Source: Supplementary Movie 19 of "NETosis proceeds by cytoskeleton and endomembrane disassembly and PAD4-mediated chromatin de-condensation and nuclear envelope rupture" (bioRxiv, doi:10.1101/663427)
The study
The authors film living mouse and human blood neutrophils and human HL-60 cells differentiated into neutrophil-like cells (dHL-60). They stimulate NETosis, the process by which neutrophils form extracellular DNA traps, follow cell structures over time, and test the role of PAD4, an enzyme that converts arginine to citrulline, including on histones.

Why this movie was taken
It compares unedited dHL-60 cells (WT, left column) with dHL-60 cells whose PAD4 gene was edited by CRISPR-Cas9, leaving very little PAD4 protein (Pad4 CR, right column). Grey is DIC (transmitted light); red is SiR-DNA, a live DNA stain. Top row: coverslip surface (Z = 0 µm); bottom row: 3 µm higher. DIC and spinning-disk confocal images were taken every 1 min. The printed clock runs from -3 to 116 min; its zero is a cell event chosen by the authors, not drug addition. 4 µM ionomycin is added when the "+Ionomycin" label appears. Scale bar 10 µm.

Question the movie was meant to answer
Do cell shape and DNA behave the same or differently after ionomycin in cells with and without normal PAD4?

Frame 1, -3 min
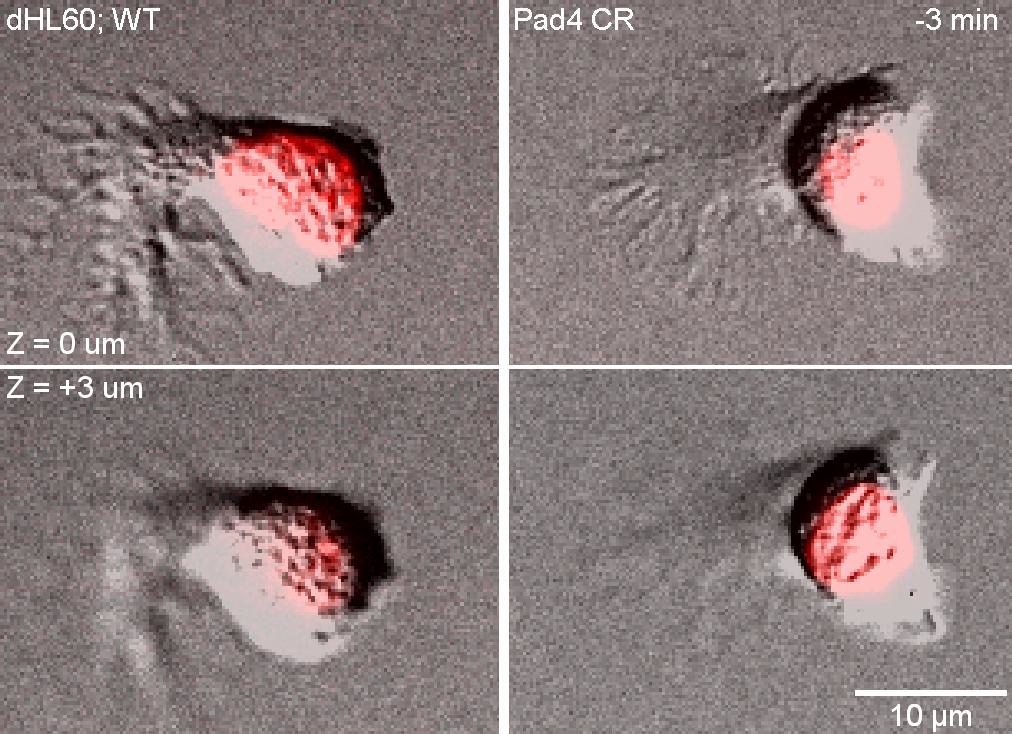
These are two neutrophil-like cells, each with an actin-rich cortex, membrane, granules and a nucleus whose chromatin is held inside a lamin-supported envelope. Neutrophils normally crawl by pushing out actin at the front and contracting myosin at the rear. Ionomycin carries calcium into the cell, and calcium activates PAD4, which citrullinates histones and weakens their hold on DNA. In other NETosis studies, chromatin decondenses, the nuclear envelope ruptures and DNA escapes through a broken plasma membrane. The comparison asks which of these steps need PAD4, and which follow from calcium alone, for example through cytoskeletal breakdown.

At present both cells look intact, and no ionomycin label has appeared. Each is attached and asymmetric: a thin, ridged fan lies against the coverslip on one side and fades 3 µm higher, while the thick cell body holds the nucleus on the other. The fan is probably a ruffling lamella at the cell front, though a single frame cannot exclude retraction fibres left by a moving cell. SiR-DNA is confined to the nucleus in both genotypes, with no DNA outside. Its mottling overlaps strong DIC relief, so I would not read it as chromatin structure. Low PAD4 has not visibly prevented this cell from spreading or polarising.

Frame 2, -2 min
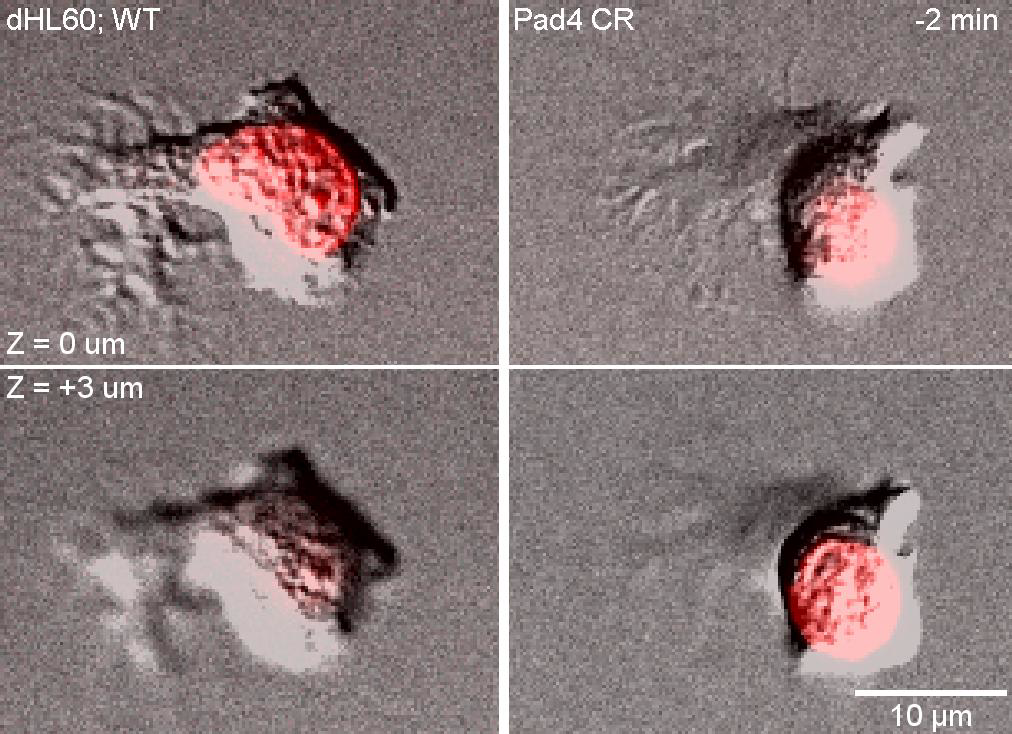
Both cells are remodelling their actin-rich cortex within a minute, with no ionomycin label yet, so this is baseline motility and not a response to the drug. The low-PAD4 cell also moves: its body and nucleus travel nearly 4 µm together, sideways relative to the fan, which stays in place on the glass, so the cell is displaced and the stage has not drifted. The fan therefore does not lead this step; it may be a lamella at the flank or one being left behind. The WT body moves much less, but pushes out an angular projection beside the nucleus, and a thick fold now runs from the body into its fan.

The fan's ridges rearrange in WT and partly fade in the low-PAD4 cell, which favours living, ruffling membrane over static retraction fibres. Actin assembly and myosin contraction probably drive these changes.

The nuclei move and deform with the cell bodies: SiR-DNA covers less area in the upper WT plane, while the low-PAD4 nucleus looks rounder there. Probably the cytoskeleton is tilting or squeezing an intact, flexible nucleus. The DNA remains compactly bounded in both, so this is not evidence of decondensation.

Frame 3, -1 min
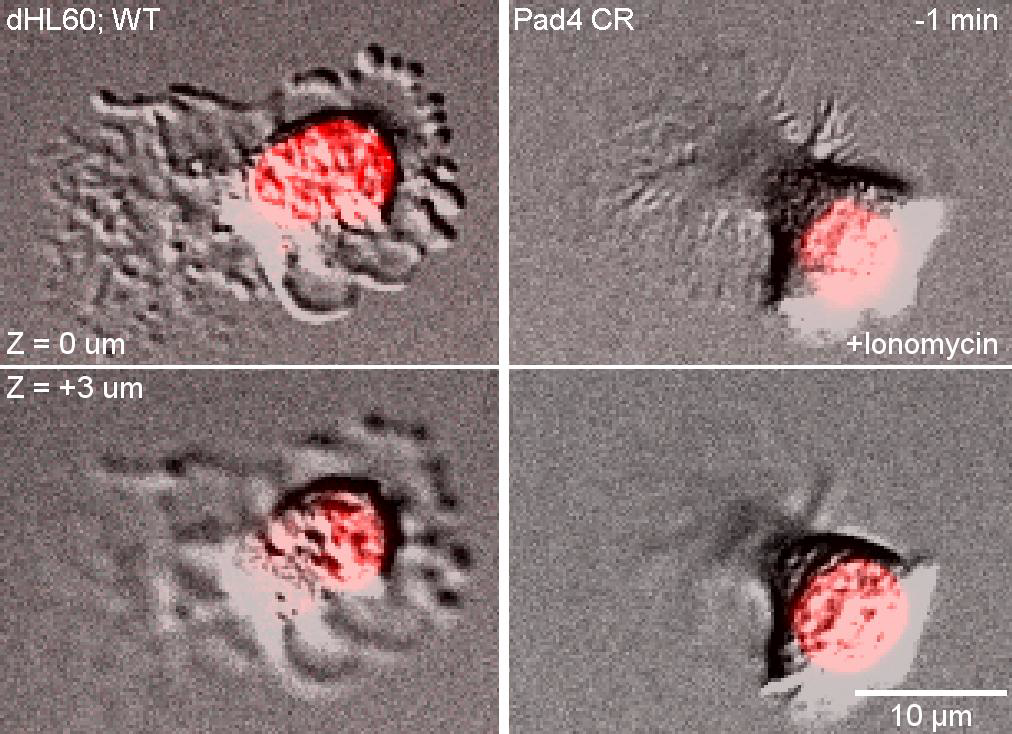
The WT cell abruptly loses its compact, polarised form and spreads, probably as ionomycin-driven calcium entry remodels its actin cortex. Within a minute the angular projection is gone, and a thin skirt with a scalloped, beaded edge and rounded lobes extends beyond the nucleus. These features are sharp at the coverslip and blurred 3 µm higher, so they lie low, which favours flattening. In other neutrophil studies, calcium activates calpain and actin-severing proteins, freeing folded membrane for rapid spreading; the lobes could instead be early blebs from a weakened cortex.

The low-PAD4 cell keeps its raised body and fan, but its ridges sharpen into radial spikes and its margin is redrawn, a change closer to baseline ruffling. The "+Ionomycin" label appears now, in the right column; if it applies to both cells, their difference could still reflect response timing rather than PAD4.

SiR-DNA stays compact and bounded in both nuclei, so WT shape changes before any visible chromatin release.

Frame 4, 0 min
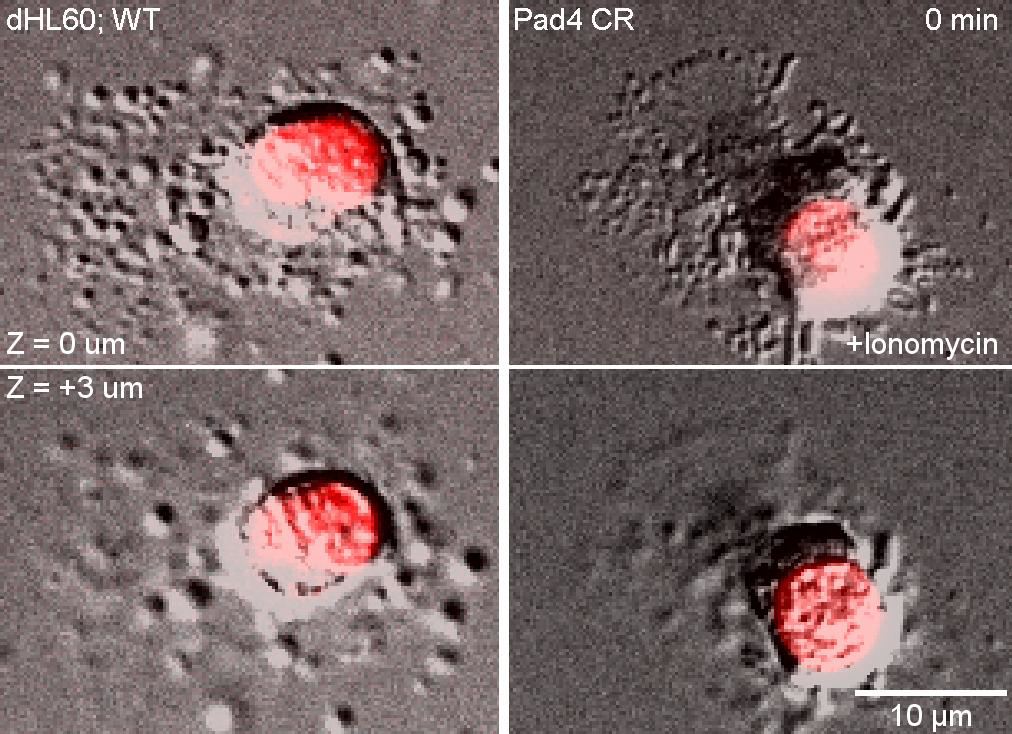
The WT cell is breaking its thin periphery into vesicles, probably because calcium has dismantled the actin cortex and its membrane attachments. Within a minute, the continuous skirt and curved lobes give way to many separate beads around a smoother, rounder body. Some beads lie beyond the former margin, favouring shed microvesicles over attached blebs, although thin tethers could escape detection. The beads carry no evident SiR-DNA, so they are not released chromatin.

The low-PAD4 cell now responds too: its radial ridges become a granular, beaded fringe, short rods and beads surround the body, and the body rounds up 3 µm above the glass. Its fragmentation looks finer and less advanced, probably the same process running slightly later. This weakens my comparison with baseline ruffling at -1 min; early membrane breakdown seems not to need normal PAD4 levels.

SiR-DNA remains compact and sharply bounded in both nuclei, so cortical remodelling precedes visible chromatin decondensation.

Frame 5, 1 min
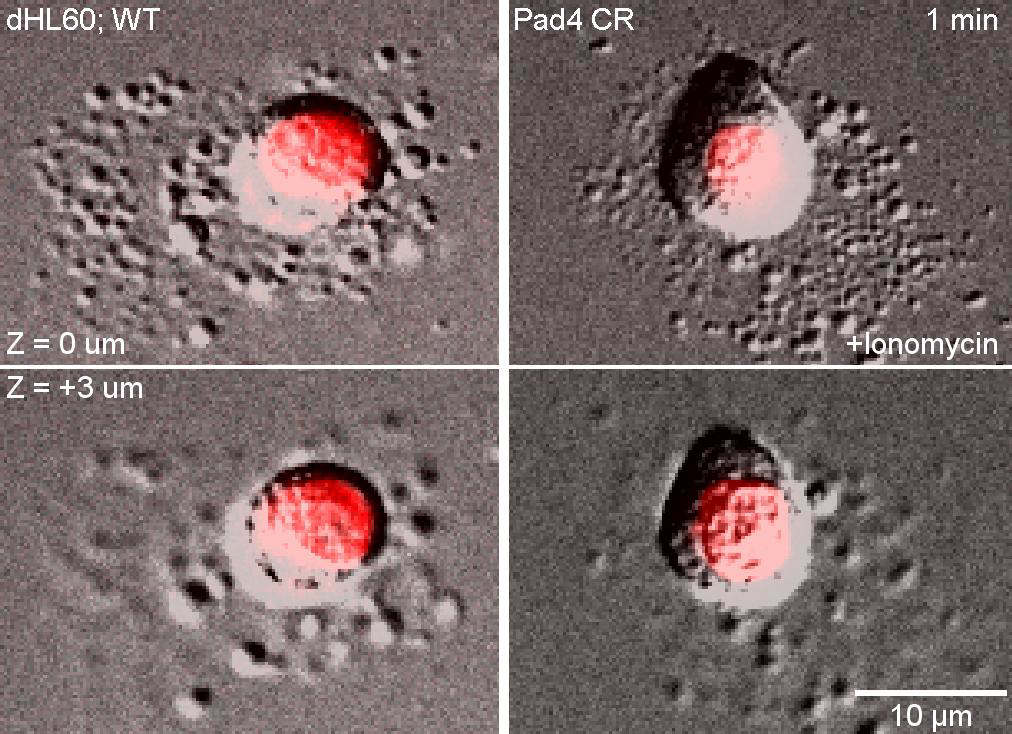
The low-PAD4 cell now reaches the shedding state WT reached a minute ago, so shedding is not blocked by low PAD4. The one-minute gap says little about speed after the drug, because the clock is set on a cell event and each column may be aligned to its own. Its body and nucleus move together about 8 µm onto the former fan, while the fan's outer remnants stay in place, so this is cell displacement, not stage drift. The ground it vacated is covered with separate beads, probably basal membrane left on the glass as adhesions and cortex failed. Residual myosin tension probably pulled the freed body across; a last step of crawling, or passive recoil, is also possible. The body is now a smooth, tapered drop.

The WT body stays in place and rounds slightly further, while its small beads thin out and larger ones remain, consistent with vesicles drifting off or fusing.

SiR-DNA remains compact in both nuclei and absent from the beads: the low-PAD4 nucleus was carried along intact, and chromatin has not visibly begun to decondense in either cell.

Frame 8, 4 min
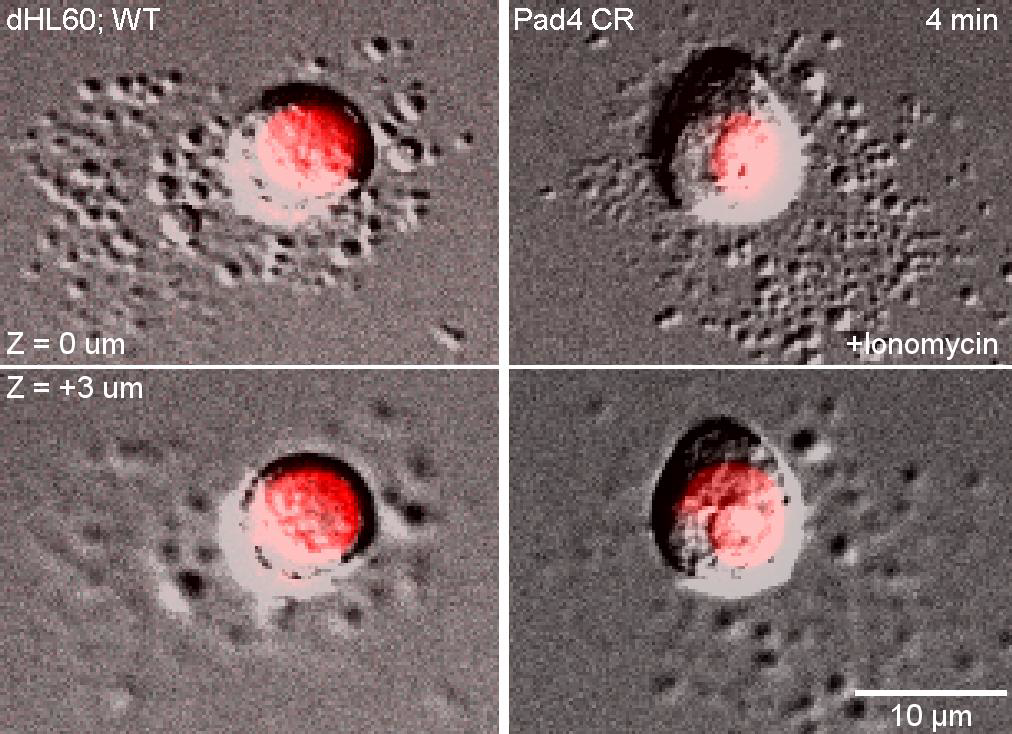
Both cells have passed the rapid shedding phase and settled into rounded, nearly stationary bodies, probably because little organised actin cortex remains to drive crawling or ruffling. Most small beads keep their arrangement on the glass and next to the body, consistent with basal membrane still held by adhesions. Around WT, several larger vesicles seen 3 µm up are lost within the first minute or two, supporting drifting away over fusion.

The nuclei now change more than the cell outlines. In WT, the SiR-DNA outline shifts from a tilted oval toward a rounder disc, perhaps as cytoskeletal squeezing relaxes or the lamina softens. In the low-PAD4 cell, 3 µm up, the nucleus progressively shows a second, crescent-shaped part beside its round part, with a curved cleft between them. A folded or lobed nucleus is probably rotating or unfolding, though surface relief makes its internal pattern uncertain. SiR-DNA still has a definite border in both, so neither nucleus has visibly released chromatin.

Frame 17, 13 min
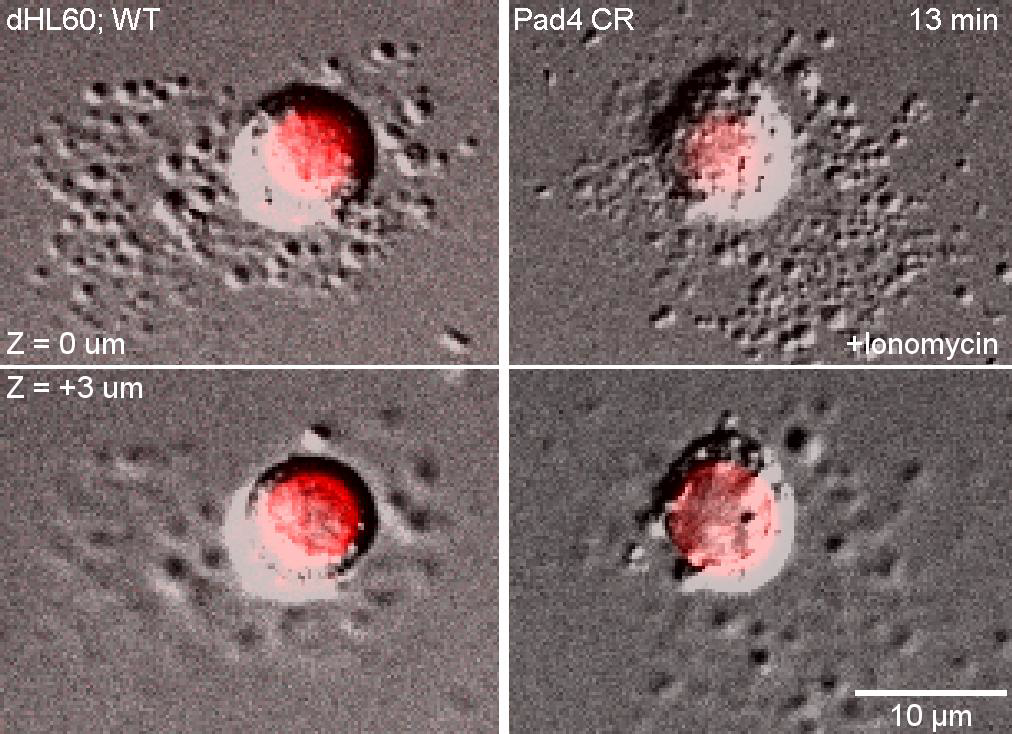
The low-PAD4 cell abruptly loses volume, probably because its plasma membrane has become leaky or ruptured and cytosol has escaped. Its smooth, drop-shaped body is stable until 11 min, then by 13 min becomes smaller and ragged, with weaker DIC relief, as expected if dense cytoplasm is lost. Small vesicles or bits of membrane now sit at its margin 3 µm up. Myosin-driven contraction could also shrink a cell, but it explains the rough surface and lost relief less well.

In the same step, the low-PAD4 nucleus loses its persistent cleft and becomes a single round disc filling much of the remaining body. This favours unfolding, perhaps with swelling as cytoplasmic constraint disappears or the lamina weakens. SiR-DNA remains bounded, so rounding does not yet show decondensation or release.

The WT cell stays smooth and its nucleus round, with only one new vesicle beside its upper surface. Near-absent PAD4 therefore does not prevent this collapse, which here comes first in the low-PAD4 cell.

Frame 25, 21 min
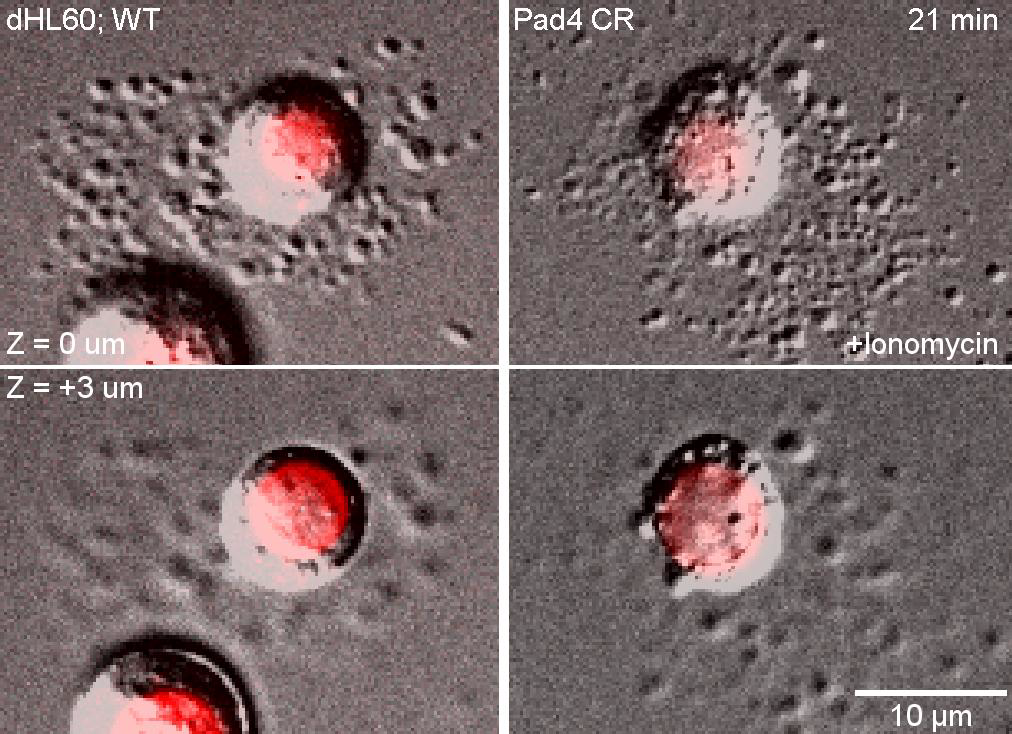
The low-PAD4 cell holds the state it reached after its abrupt volume loss. Its body stays small and rough, and its round, bounded SiR-DNA disc fills most of it, fading by roughly a tenth without changing size. A single step followed by a plateau fits loss of cytosol through a leaky membrane better than continuing contraction. No SiR-DNA spreads beyond the nuclear border, so the lamina or remaining membranes, or still-condensed chromatin, probably hold the DNA in place.

The WT cell keeps its smooth, intact-looking body but is loosely held: it shifts by about 1 µm relative to its shed vesicles, and vesicles touch its upper margin at changing positions. Its SiR-DNA gradually covers less area at the glass while staying similar 3 µm up, so the nucleus has probably lifted or turned with the body, not condensed.

At 19 min another cell enters beside the WT vesicle field and is still moving by several micrometres a minute at 21 min. It is round, in better focus 3 µm up, and leaves no trail, so it is probably drifting rather than crawling, and says nothing about this cell's response.

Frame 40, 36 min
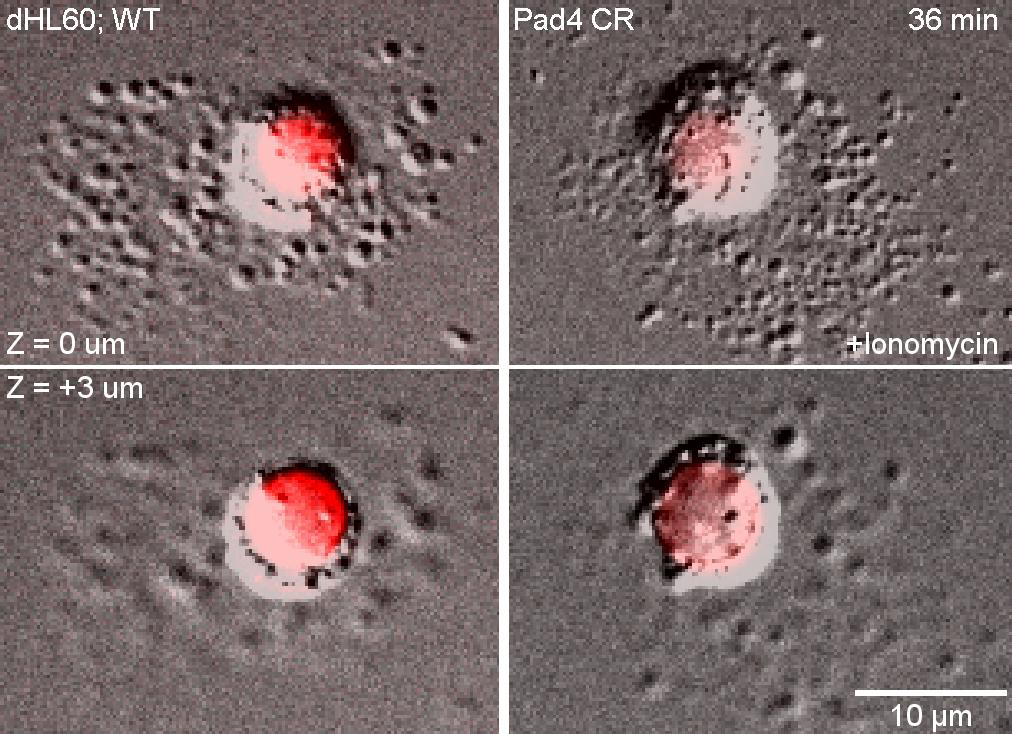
The WT cell now goes through the collapse the low-PAD4 cell showed by 13 min, probably because its plasma membrane has become leaky and cytosol has escaped. Its body is smooth at 23 min, but by 25 min its outline covers nearly a fifth less area, with weak DIC relief and granular remnants around a nucleus that fills most of it; little changes in size afterward. Both genotypes thus take the same step, about 11 min apart, and one cell each cannot tie that delay to PAD4. The visiting cell also sweeps close past the WT body at 23–24 min, so contact or flow may have helped trigger the step; it is gone by 26 min, supporting passive drift.

The nuclei now differ more. From about 25 min WT SiR-DNA becomes brighter and, most clearly 3 µm up, more even without widening, while the low-PAD4 nucleus stays dimmer and mottled. Chromatin is probably loosening inside the WT nucleus and losing its denser patches, although more dye may also enter the leaky cell. Dye entry alone explains the difference less well, since the low-PAD4 cell became leaky earlier without brightening. Both nuclei keep a definite border, so no DNA release is visible.

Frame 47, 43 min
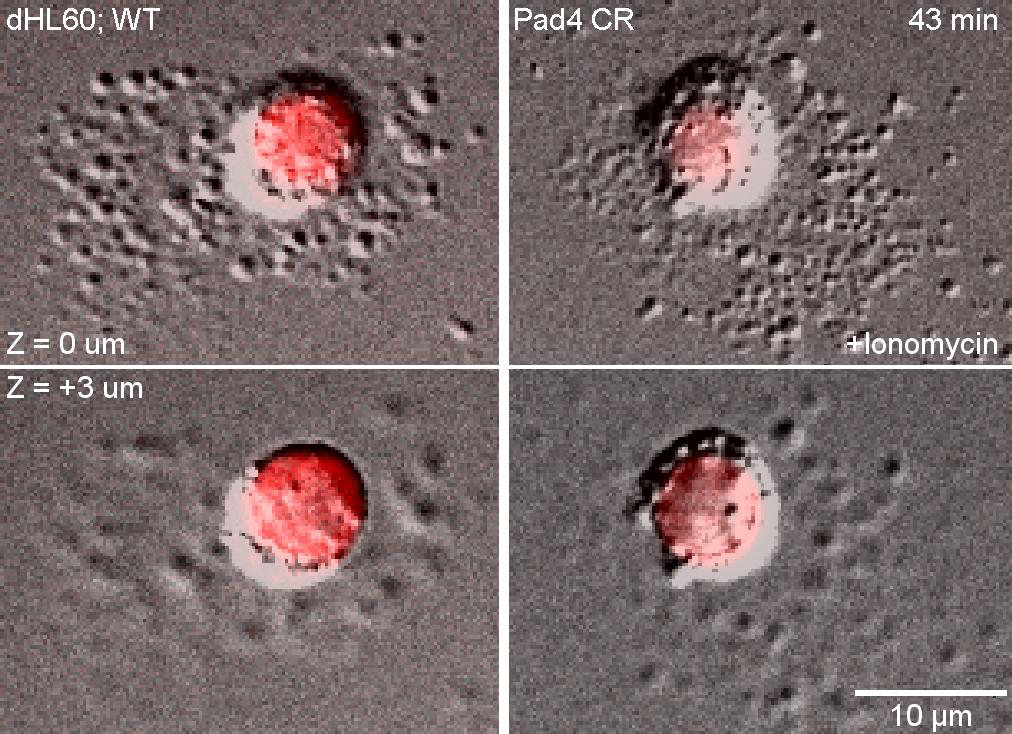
The WT chromatin now probably breaks out of the nucleus and expands into the surrounding cell remnant. Its SiR-DNA is compact, bright and even until 40 min, grows slightly by 41 min, then by 42 min becomes wider in both planes and, 3 µm up, about a third dimmer. It ends about 17% wider 3 µm up (7.2 to 8.4 µm) and reaches the body margin on one side. That dimming is what the same DNA would give when diluted over the larger area, so extra dye uptake or a tilting nucleus fits less well. Chromatin that had already become even probably decondensed first, and the sudden step marks failure of a barrier, perhaps the lamina and nuclear envelope, neither labelled here. In other neutrophils the lamin layer ruptures as chromatin expansion starts (PMC6138659).

The WT body swells with its DNA, by about a fifth in area, and its granular margin becomes smooth and round. Some membrane or cortex therefore probably still encloses the chromatin, so the leaky membrane inferred earlier cannot be wide open. No SiR-DNA lies outside.

The low-PAD4 nucleus stays unchanged, despite collapsing first. This fits PAD4-dependent decondensation, but one cell each cannot establish it.

